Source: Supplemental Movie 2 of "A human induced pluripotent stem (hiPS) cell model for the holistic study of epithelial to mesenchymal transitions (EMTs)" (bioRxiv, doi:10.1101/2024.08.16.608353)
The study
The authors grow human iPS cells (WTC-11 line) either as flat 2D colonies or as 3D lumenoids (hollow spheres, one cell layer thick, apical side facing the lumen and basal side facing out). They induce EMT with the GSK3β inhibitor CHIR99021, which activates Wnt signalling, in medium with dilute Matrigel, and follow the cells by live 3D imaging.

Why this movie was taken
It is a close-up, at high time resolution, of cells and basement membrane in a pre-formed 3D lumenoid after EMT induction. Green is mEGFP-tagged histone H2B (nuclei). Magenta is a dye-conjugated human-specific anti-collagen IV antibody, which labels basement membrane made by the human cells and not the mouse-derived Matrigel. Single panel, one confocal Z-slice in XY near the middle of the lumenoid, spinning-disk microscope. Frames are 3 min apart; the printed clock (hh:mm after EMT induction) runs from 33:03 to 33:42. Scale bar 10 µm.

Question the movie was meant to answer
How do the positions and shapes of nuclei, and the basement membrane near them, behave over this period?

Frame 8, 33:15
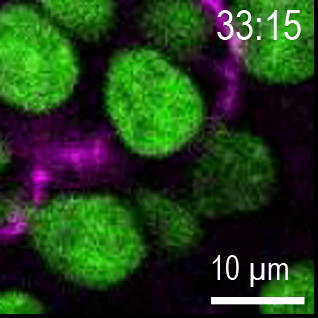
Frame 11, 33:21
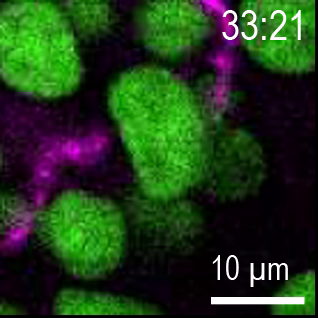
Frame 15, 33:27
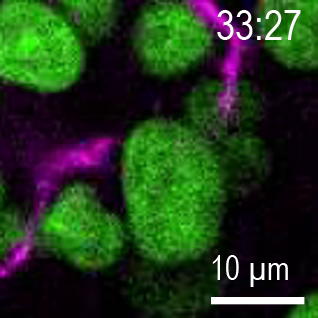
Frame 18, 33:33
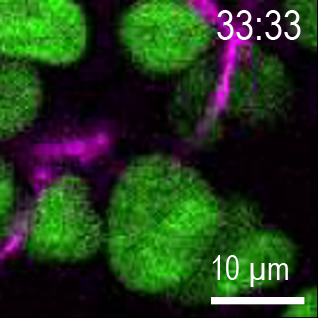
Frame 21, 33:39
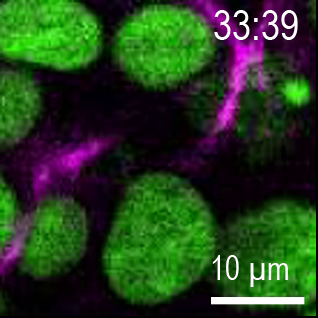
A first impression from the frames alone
Fast run-and-stop nuclear passage through a roomy break: elongation without a waist. Seen: the nucleus reorients toward the break. It then moves outward at about 1 µm/min relative to the collagen IV for about 15 min, front first and rear later, lengthens from about 12 to 15-16 µm, then almost stops once outside. It lengthens although the break is as wide as or wider than the nucleus in this plane. Known: nuclei squeezed through tight pores usually form a waist, and a nucleus can also be lengthened by pulling from its front. Inference: the cell body may already have extended outside, with the nucleus hauled after it, so that nuclear translocation rather than whole-cell migration sets this fast, brief run. The lack of a stall suggests the basement membrane is not the rate-limiting barrier at such breaks.

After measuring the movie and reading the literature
Nucleus exits quickly through a roomy hole
In one stem cell leaving its hollow ball, the nucleus moved about 14 micrometres through a wide gap in the surrounding membrane in 15 minutes and then stopped; it looked longer on the way, but one image slice cannot show whether it was stretched, tilted or flattened.

What could not be tested comes first: there is no z-stack and no marker for membrane, actin or myosin, so neither true hole width nor force can be read here. The evidence is one nucleus in one passage.

When human iPS cells undergo EMT in a lumenoid they must cross the collagen IV shell they made. The first reader saw a nucleus run through a wide gap, lengthen without a waist and stop, and inferred hauling by a cell body already outside.

The motion is real. Relative to the two collagen edges the centroid moved 14 µm outward from 33:15 to 33:30, about 0.93 µm/min, then stayed put for 12 min. The front advanced about twice as far as the rear between 33:18 and 33:24, and the rear then caught up. The long axis rose from 11.9 to 16.0 µm. The gap measured 11.5-12.9 µm and the nucleus spanned at most 9.4 µm of it, though the faintest collagen signal leaves less room. Solidity stayed at 0.97-0.98; the same measure gave 0.83 for the waisted nucleus of Movie 1.

The cause is undecided. Until 33:21 the lengthening fits a constant-volume stretch: the short axis thins about as predicted and brightness holds. From 33:24 it does not: the short axis is 9.9 µm where 8.2 is predicted, in 11 of 12 cut-off settings it is too wide, the signal falls, and the larger section persists after the stop. Neighbouring nuclei changed section area twofold or more in the same plane, so tilt, z shift or flattening must be allowed for. I hold that as the larger part at 50%, a pull at 30%.

Whether wide breaks remove a barrier is also open, with three passages. In Movie 1 a waisted nucleus crossed in about 9 min, no slower than this one, although that movie's scale bar disagrees about twofold with Fig. 4C. In Movie 3 the bulk of a nucleus waited about 9 min inside a narrow hole and needed up to 18 min. Waiting time before entry was not measured.

The paper shows this exact event in Fig. 4D as 'minimal nuclear deformation'; in Figs 3-5, S1 and the passages read I found no speed, gap width or axis length for it. Nearest is PMC11338266: elongation and fastest transit at channels near nuclear width, with pulling tested, in cancer cells. PMC10605924 shows protrusion-first crossing of basement membrane with an elongated nucleus. What remains is a modest new case of a known kind.

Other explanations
1. Front pulling as the main cause of the lengthening (first reader), 30%. For: fit to simple stretch until 33:21, front-first motion, no waist; elongation read as pulling is published for channels near nuclear width (PMC11338266). Against: from 33:24 the short axis widens instead of thinning, and the larger section persists. Whether the cell body was already outside is untested.
2. Hidden constriction above or below the plane, 12%. For: the gap is about 2 µm narrower before and mostly after; the faintest collagen signal leaves less room. Against: 1-2 µm in-plane clearance on each side at the middle cut-off.
3. Real swelling or spreading after exit, 8%. For: larger area with lower H2B signal; in Movie 3 section area also about doubles (2,300-2,450 to 4,800-5,400 px). Against: neighbours in the main movie vary as much.
RATE LIMIT: 'the membrane is not the barrier at such breaks' is undecided, n = 3 passages. Against a special role of wide breaks: in Movie 1 a tightly waisted nucleus moved 97 px past the collagen in 9 min, about 1.6 µm/min at about 0.145 µm/px (scale inferred from Fig. 4C; its movie bar would give a faster value). For: in Movie 3 a nuclear bleb sits in a narrow hole while the bulk stays inside, 29:54-30:03, and the bulk is out only at 30:12; net 53 px, about 7 µm in 18 min, 0.4 µm/min perpendicular to the membrane. Waiting time before entry was not measurable.

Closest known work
Nearest: PMC11338266 (passages read): MDA-MB-231 nuclei in hydrogel channels; speed peaks at a width near the nuclear diameter, excess elongation peaks at 12 µm channels (nucleus 11.6 µm) and falls with DN-KASH or no fibronectin, read as pulling. Same: elongation and quick transit at near-nuclear width. Differs: cancer cells, long channels, mechanism tested.
PMC10605924 (passages read): long protrusions cross collagen IV first, the nucleus follows elongated; myosin II needed. Same: the order the first reader proposes. Differs: cancer spheroids in collagen I.
PMC9498339 (passages read): holes grow beyond nuclear size and followers use existing ones. Same: roomy holes. Differs: no single-nucleus transit in passages read.
PMC10171865 (passages read): mouse streak EMT, basement membrane breakdown and basal movement of cell bodies; no nuclear transit in passages read.
PMC6581915 (search abstract only): immune cells using weak spots.
Left as new: the timing and in-plane shape of one such passage in a human iPS lumenoid.

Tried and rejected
My first reading said the shape change was not a stretch at all; a sweep of 12 cut-off settings showed that 33:15-33:21 does fit a stretch, so I lowered it from 65% to 50%. I also first counted Movie 3 as a fast run and stop; enlarged frames show a hold in the hole, so I withdrew that. Fixed grey threshold merged the nucleus with dim neighbours; raw-frame track unsafe because of crop jumps. Collagen cut-off 35 picked noise. One late mask (33:36 at 50%) merged and was ignored. Edge width as a focus test rose at 33:21-33:33 but includes overlapping dim nuclei: inconclusive. Movie 1 masks at 29:57-30:00 failed; Movie 3 masks at 29:57-30:09 merged; not used.

